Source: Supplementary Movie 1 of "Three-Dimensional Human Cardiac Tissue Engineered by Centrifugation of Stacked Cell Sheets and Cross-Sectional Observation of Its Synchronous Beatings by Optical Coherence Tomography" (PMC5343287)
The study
The authors differentiate human iPS cells (line 201B7) into cardiac cells, grow them to confluence on a temperature-responsive surface from which they can be released as an intact sheet by cooling, stack such sheets with the help of centrifugation, and examine the structure and contractile activity of the layered tissue.

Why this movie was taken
It shows the starting material, the cardiac cells still on the temperature-responsive culture surface. It is a single-panel phase-contrast view at x100, recorded with a CCD camera. There is no fluorescent marker or stain; grey levels and any colour tints are optical. No drug or other treatment is mentioned. In this culture system about 80% of the differentiated cells are positive for cardiac troponin T and sarcomeric alpha-actinin; the other cells are not identified. Frame interval, playback speed, day of culture and scale bar are not given. About a third of the file's frames appear to be repeats.

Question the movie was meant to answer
Do the cells on the culture surface show contractile movement, and if so, how is it distributed across the field and over time?

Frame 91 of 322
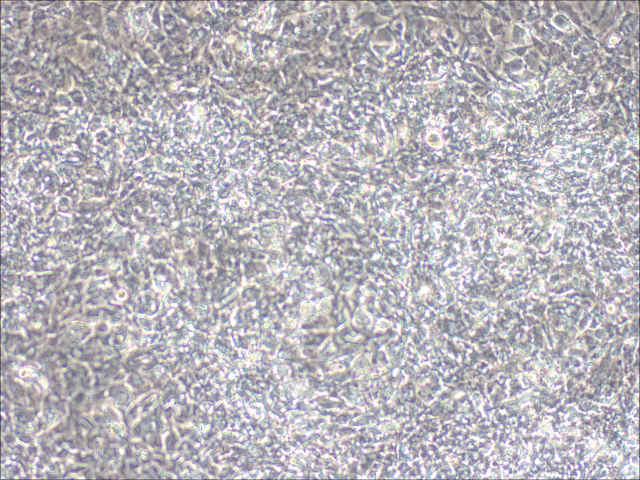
Human iPS-derived cardiomyocytes, mixed with a minority of unidentified cells, have packed into a continuous layer on the temperature-responsive surface. Cells press against one another with no bare substrate evident. Most of the layer is a dense mosaic of small, refractile cells, probably thick or piled up in the brightest areas, while larger, flatter cells with traceable outlines lie toward the upper margin. Phase contrast cannot say which of these are cardiomyocytes. A few round, bright bodies are probably loosely attached or dying cells on top.

In cardiomyocytes generally, an action potential opens L-type calcium channels, the entering calcium releases more from the sarcoplasmic reticulum, and calcium binding to troponin lets myosin pull on actin and shorten the sarcomeres. Immature iPS-derived cells often fire spontaneously, and gap junctions pass the excitation to neighbours, while adherens junctions and desmosomes transmit the force. Non-muscle cells can be tugged passively.

The movie asks whether this layer beats while still anchored, and whether it does so as one unit or in separate patches. Confluence provides the contacts that coupling needs, but does not prove coupling. One frame cannot show whether the cells are contracted or relaxed, so this serves as the positional reference for later displacement.

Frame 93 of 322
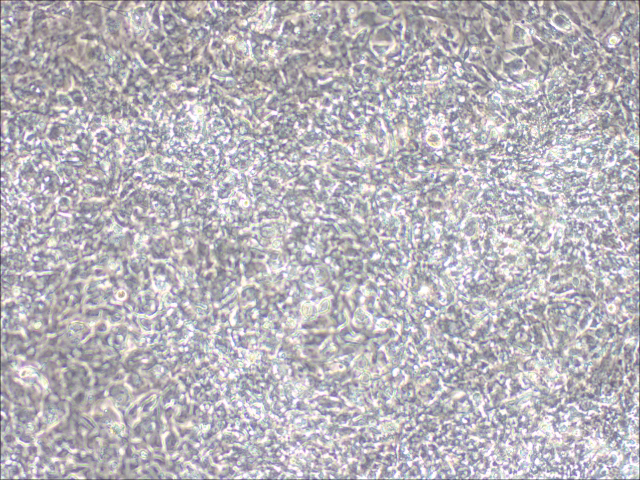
The layer is finishing a relaxation. The slender branched cell and the bright round body beside it slide back the last third or so of their stroke, away from the middle of the field, while the interlaced cells on the opposite side recoil slightly the other way. Because distant cells return together in opposite directions, this is tissue letting go of internal tension and not a shift of the dish. By frame 93 the cells are close to their resting positions. The paired refractile cells near the centre barely move, so they sit where the pulls nearly cancel or where little shortening occurs.

In cardiomyocytes generally, relaxation follows the return of calcium to the sarcoplasmic reticulum and its extrusion from the cell; myosin then releases actin, and stretched junctions, neighbours and surface attachments draw the cells back. That is the probable mechanism here, although calcium is not reported. The recoil implies a contraction just before the first frame. The movement is only a fraction of a cell's width, and its rate in real time is unknown because the frame interval is not given.

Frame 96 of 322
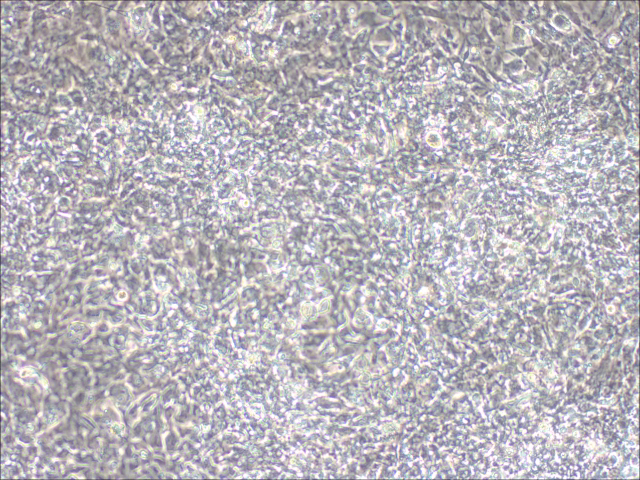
The layer contracts. After a moment at rest around frame 94, much of the field moves at once, and by frame 96 most of the stroke is done. The branched cell and its round neighbour are pulled in toward the middle of the field, and the interlaced cells on the far side are pulled in to meet them. These opposite displacements at the same moment are internal shortening, since a moving stage or drifting layer would carry every cell the same way. The flatter cells at the margin shift less, and the paired refractile cells near the centre hardly move.

The cardiomyocytes are probably responding to a spontaneous action potential. In these cells generally, calcium entry triggers calcium release from the sarcoplasmic reticulum, and myosin shortens the sarcomeres. Any one moving cell may be contracting or simply towed through its junctions, because phase contrast does not show which cells are muscle. Widely separated patches begin together within about a frame, which suggests electrical coupling across the layer without measuring it.

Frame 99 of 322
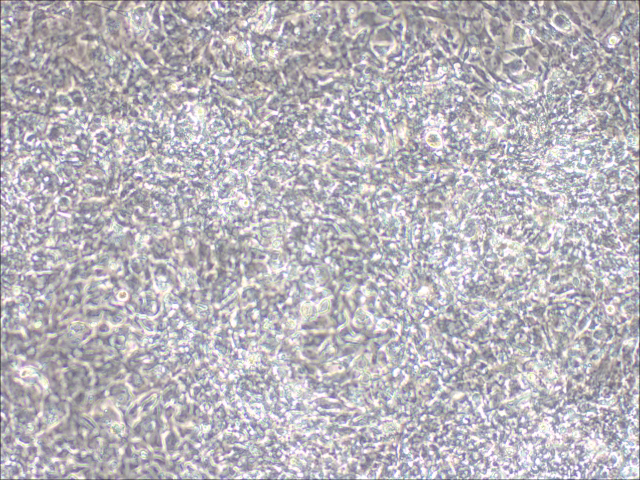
The layer completes its contraction and holds it. Cells reach full displacement at frame 97 and stay there through frame 99, so the apparent stillness at the end is tissue held short, not rest. Among the interlaced cells, the small round body and its neighbours have been drawn inward, the body by roughly a seventh of its own diameter. On the opposite side the branched cell lies at the far end of its stroke. The paired refractile cells near the centre stay almost fixed between them.

A brief hold is expected when cytosolic calcium remains high enough for myosin to keep cycling against actin; here that is inference, as only position is seen. Cells do not pull apart and no gap opens, so junctions carry the load between shortening regions and the regions they stretch. Adhesion to the culture surface probably limits the stroke. Patches on both sides reach and hold their displaced positions together, which fits a common excitation reaching them in the same beat.

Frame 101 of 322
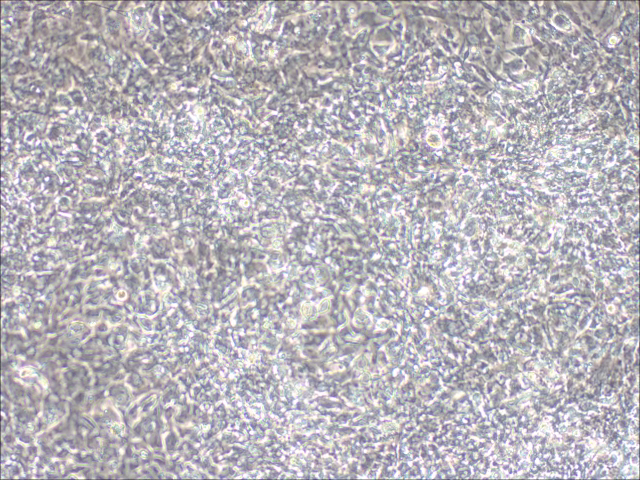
The layer is relaxing. Between frames 99 and 101 the displaced cells on both sides travel back toward their resting positions, and about two-thirds of the stroke has been recovered. The curved cell and small round body among the interlaced cells move outward again, and the branched cell recoils in the opposite sense across the field. The changed outline of the curved cell is therefore part of recoil, not the onset of a beat. The flatter cells at the margin also return slightly, and the paired cells near the centre again move very little.

The probable driver is falling calcium: as myosin detaches, the elastic load stored in stretched neighbours, junctions and surface attachments pulls the cells back. The return is somewhat slower than the inward stroke, the usual order for a cardiac twitch. Opposite sides let go together, so the layer has now gone through contraction, hold and release in step in these patches. Which cells generate the force and which are towed remains unknown.

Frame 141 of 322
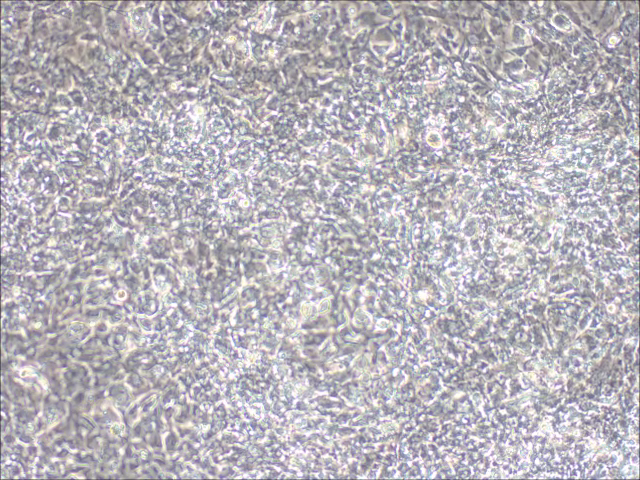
The layer beats rhythmically. Four contractions pass between frames 101 and 141, one about every ten frames, and frame 141 catches the cells near the end of a relaxation. Each beat pulls the branched cell and the round body beside it inward and releases them, while the interlaced cells on the other side make the opposite stroke in step. Movement is strongest in these two regions, smaller in the flatter marginal cells and slight in the paired refractile cells near the centre.

The regular repeat is most simply explained by spontaneous pacemaking, with gap junctions carrying excitation through the layer, although voltage and calcium are not recorded. In other work, purified human iPS-derived cardiomyocytes on temperature-responsive surfaces also beat synchronously and periodically (PMC5965888). The displacement is only a fraction of a cell's width, probably because immature myofibrils work against surface adhesion and against neighbours that contract at the same time. Cells recover their positions after every beat, so junctions and anchorage withstand the repeated load.

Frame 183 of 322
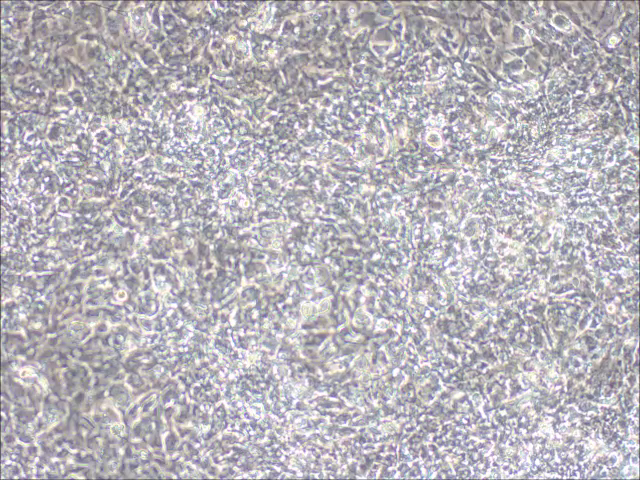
The layer keeps beating at the same rate, with four more contractions in this interval, and frame 183 catches the next one just beginning. The branched cell and the round body beside it are leaving rest again, moving inward together, so their mutual spacing hardly changes even though both are displaced. The paired refractile cells near the centre stay almost fixed through every beat, which makes them a poor guide to whether the layer is active.

Between beats the cells regain their earlier resting positions, with no lasting shortening, detachment or rearrangement. Junctions and surface attachments probably act as the elastic restraint that draws them back once calcium falls and myosin releases actin; a sustained contracture would instead leave them drawn together. The stroke neither grows nor fades, so there is no sign of fatigue. The two active sides remain in step from beat to beat, which suggests a shared excitation, most simply one pacemaker driving a coupled layer.

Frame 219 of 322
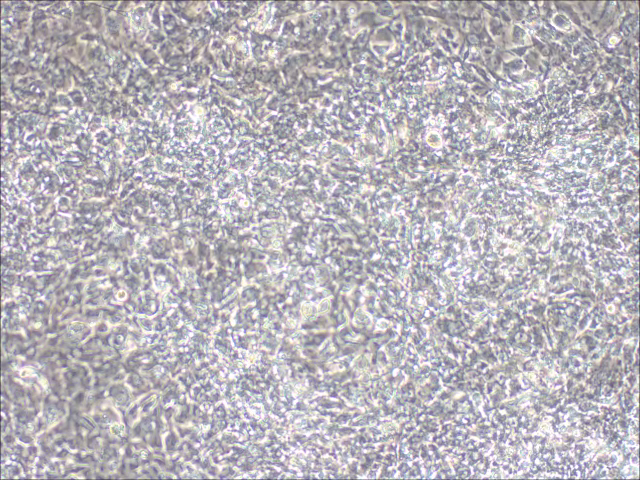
The layer makes four further contractions in this interval, and frame 219 catches it partway through relaxation. The branched cell and its round neighbour are still recoiling outward, and the interlaced cells on the far side are recoiling the opposite way. The pace and the size of the stroke are unchanged, so the beating has neither strengthened nor weakened. The paired refractile cells near the centre look less crisp but hardly move.

The cardiomyocytes are not contracting isometrically, because cells shift visibly against one another in each beat. However, the stroke is small, and much of the force probably goes into surface adhesion and into stretching neighbours. This tug of war follows when many regions shorten at once in an anchored sheet: each can pull inward only by stretching the tissue between. The steady pace is consistent with a stable pacemaker, inside or outside this field. Calcium handling probably resets fully between beats, since position does, but it is not measured.

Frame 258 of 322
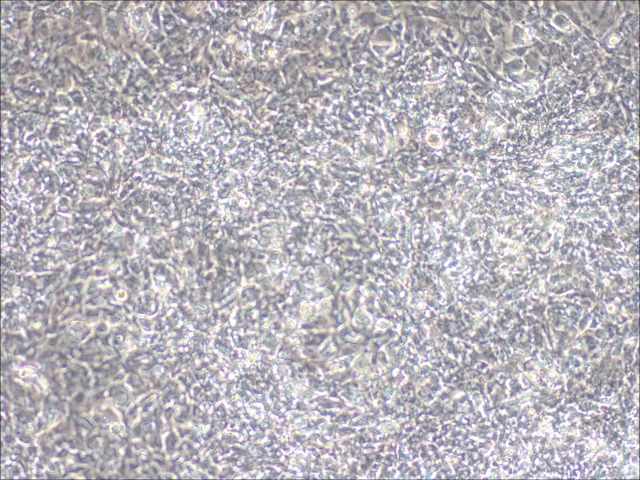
The layer continues to beat in step, with four contractions since the last view, and frame 258 falls late in a relaxation. The branched cell is nearly back at rest, and the interlaced cells opposite are completing their recoil at the same time. What looks like a change of brightness in the branched cell's processes comes with real displacement, since the round body beside it moves the same way in each beat. The neighbourhood stands out because it makes one of the largest strokes in the layer.

A larger stroke there could mean better-aligned or more contractile cardiomyocytes, weaker anchorage, or an uneven pull from stronger tissue next to it; displacement alone cannot separate these. Beating also involves the interlaced cells and the flatter marginal cells, so it is not confined to one patch. The layer has not fatigued or gone into contracture, and no gap shows that contacts or adhesion are failing under the repeated load.

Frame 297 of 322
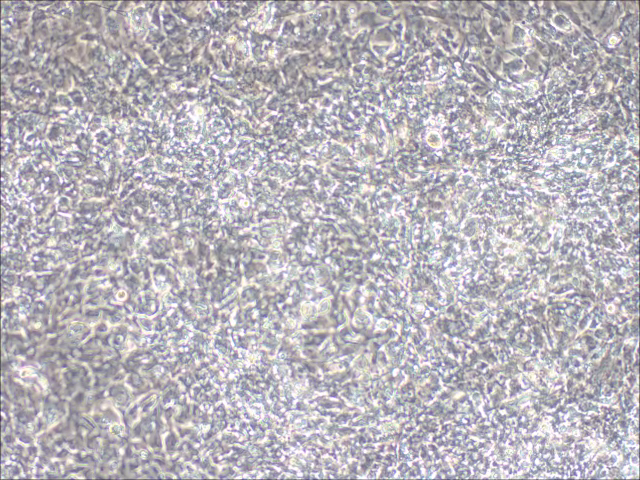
The layer beats four more times in this interval without a change of pace, and frame 297 catches it partway through relaxation. The branched cell and the round body beside it are recoiling outward after being drawn in, and the interlaced cells on the other side recoil the opposite way. Each resting interval brings the cells back to the same places, so there is no lasting shortening, and the layer remains confluent and anchored.

Activity is widespread, with large strokes in these two regions and much smaller ones near the centre. No wave crosses the field that these frames can resolve: separated patches start and release within about half a frame of one another, a small part of the ten-frame cycle. Gap-junction conduction fast enough to cross the field within that time is the probable reason, although a common outside trigger would look alike. Faint out-of-focus bodies that slide slowly past the branched cell's neighbourhood do not follow the beat, so they are probably debris or loose cells in the medium above.

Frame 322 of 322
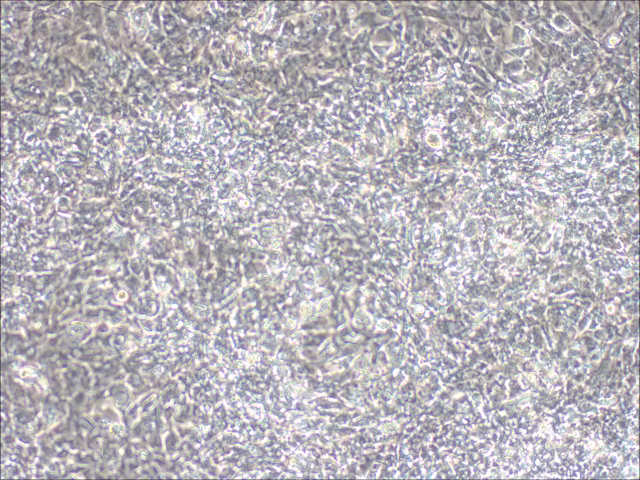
The layer is still beating at the end: two full contractions pass in this interval, and the last frame stops during a third, with most of the inward stroke done. The branched cell and the round body beside it are again displaced toward the middle of the field, and the interlaced cells opposite are pulled in to meet them. The paired refractile cells near the centre scarcely move, as in every earlier beat.

The movie's question therefore has a positive answer. The cells contract rhythmically while anchored, with a small stroke, across almost the whole field and nearly in step. The size and direction of movement differ from patch to patch, as expected when many regions shorten together and stretch what lies between them. Spontaneous pacemaking spread by gap junctions is the likely cause, and recoil of junctions and surface attachments probably resets the cells between beats. Calcium or voltage imaging would be needed to locate the pacemaker and measure conduction, and force measurement to learn how much tension the surface holds back.

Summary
Human iPS-derived cardiomyocytes, mixed with unidentified cells, form a confluent layer that beats rhythmically while anchored to the temperature-responsive surface. From frame 91 to 322 the layer begins 24 contractions, one about every 9.8 frames, with no pause and no clear change in rate or stroke. In each beat cells move inward quickly, hold for about two to three frames, and recoil slightly more slowly. The first views span one such cycle: relaxation to frame 93, contraction by 96, hold to 99, relaxation by 101.

In cardiomyocytes generally, each beat follows a calcium rise that lets myosin shorten the sarcomeres. Here cells return to the same resting positions each time, with no contracture, detachment or rearrangement. Junctions and surface attachment probably limit the shortening and help restore it. Calcium, voltage and force were not measured.

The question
Yes, the cells show contractile movement. It is regular and sustained, and it involves nearly the whole field. The stroke is small, at most a fraction of a cell's width. It is largest around the slender branched cell and among the interlaced cells on the opposite side, smaller in the flatter marginal cells and slight in the paired cells near the centre. The two most active regions move toward each other at the same moment, which excludes stage vibration and drift. Separated regions keep in step to within about half a frame, a twentieth of the cycle, so the layer beats nearly synchronously and any wave is too fast to resolve. The rate in real time is unknown because the frame interval is not given.

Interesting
First, one steady rhythm is shared across the field. A single dominant pacemaker, within or outside the field, driving a well-coupled layer would explain it. In other work, purified human iPS-derived cardiomyocytes on temperature-responsive surfaces also beat synchronously (PMC5965888). I am confident of the shared rhythm but unsure of its source. Fast calcium or voltage imaging, with local pacing, would show it.

Second, timing is uniform but motion is not. During a contraction, about twenty small foci draw tissue inward while zones between them are stretched. These may be stronger or better-aligned groups of cardiomyocytes pulling on weaker, more firmly held or non-muscle neighbours. In other iPS-derived cardiomyocyte sheets, excitation travelled in one direction, yet contraction began at several sites (PMC7511828). Confidence is high for the pattern and low for its cause. Traction force microscopy followed by troponin T staining of the same field would test it.

Third, the paired cells near the centre scarcely move although the layer around them beats. They could be passive, firmly held, or balanced between opposing pulls. Confidence in the small stroke is high, but the cause is open; staining them, or cutting the layer on one side, would separate these. Separately, several out-of-focus bodies drift slowly in the same general direction across the layer without following the beat, including one that produces the oblique band in the kymograph around frames 240–290. They are probably debris or loose cells in the medium.

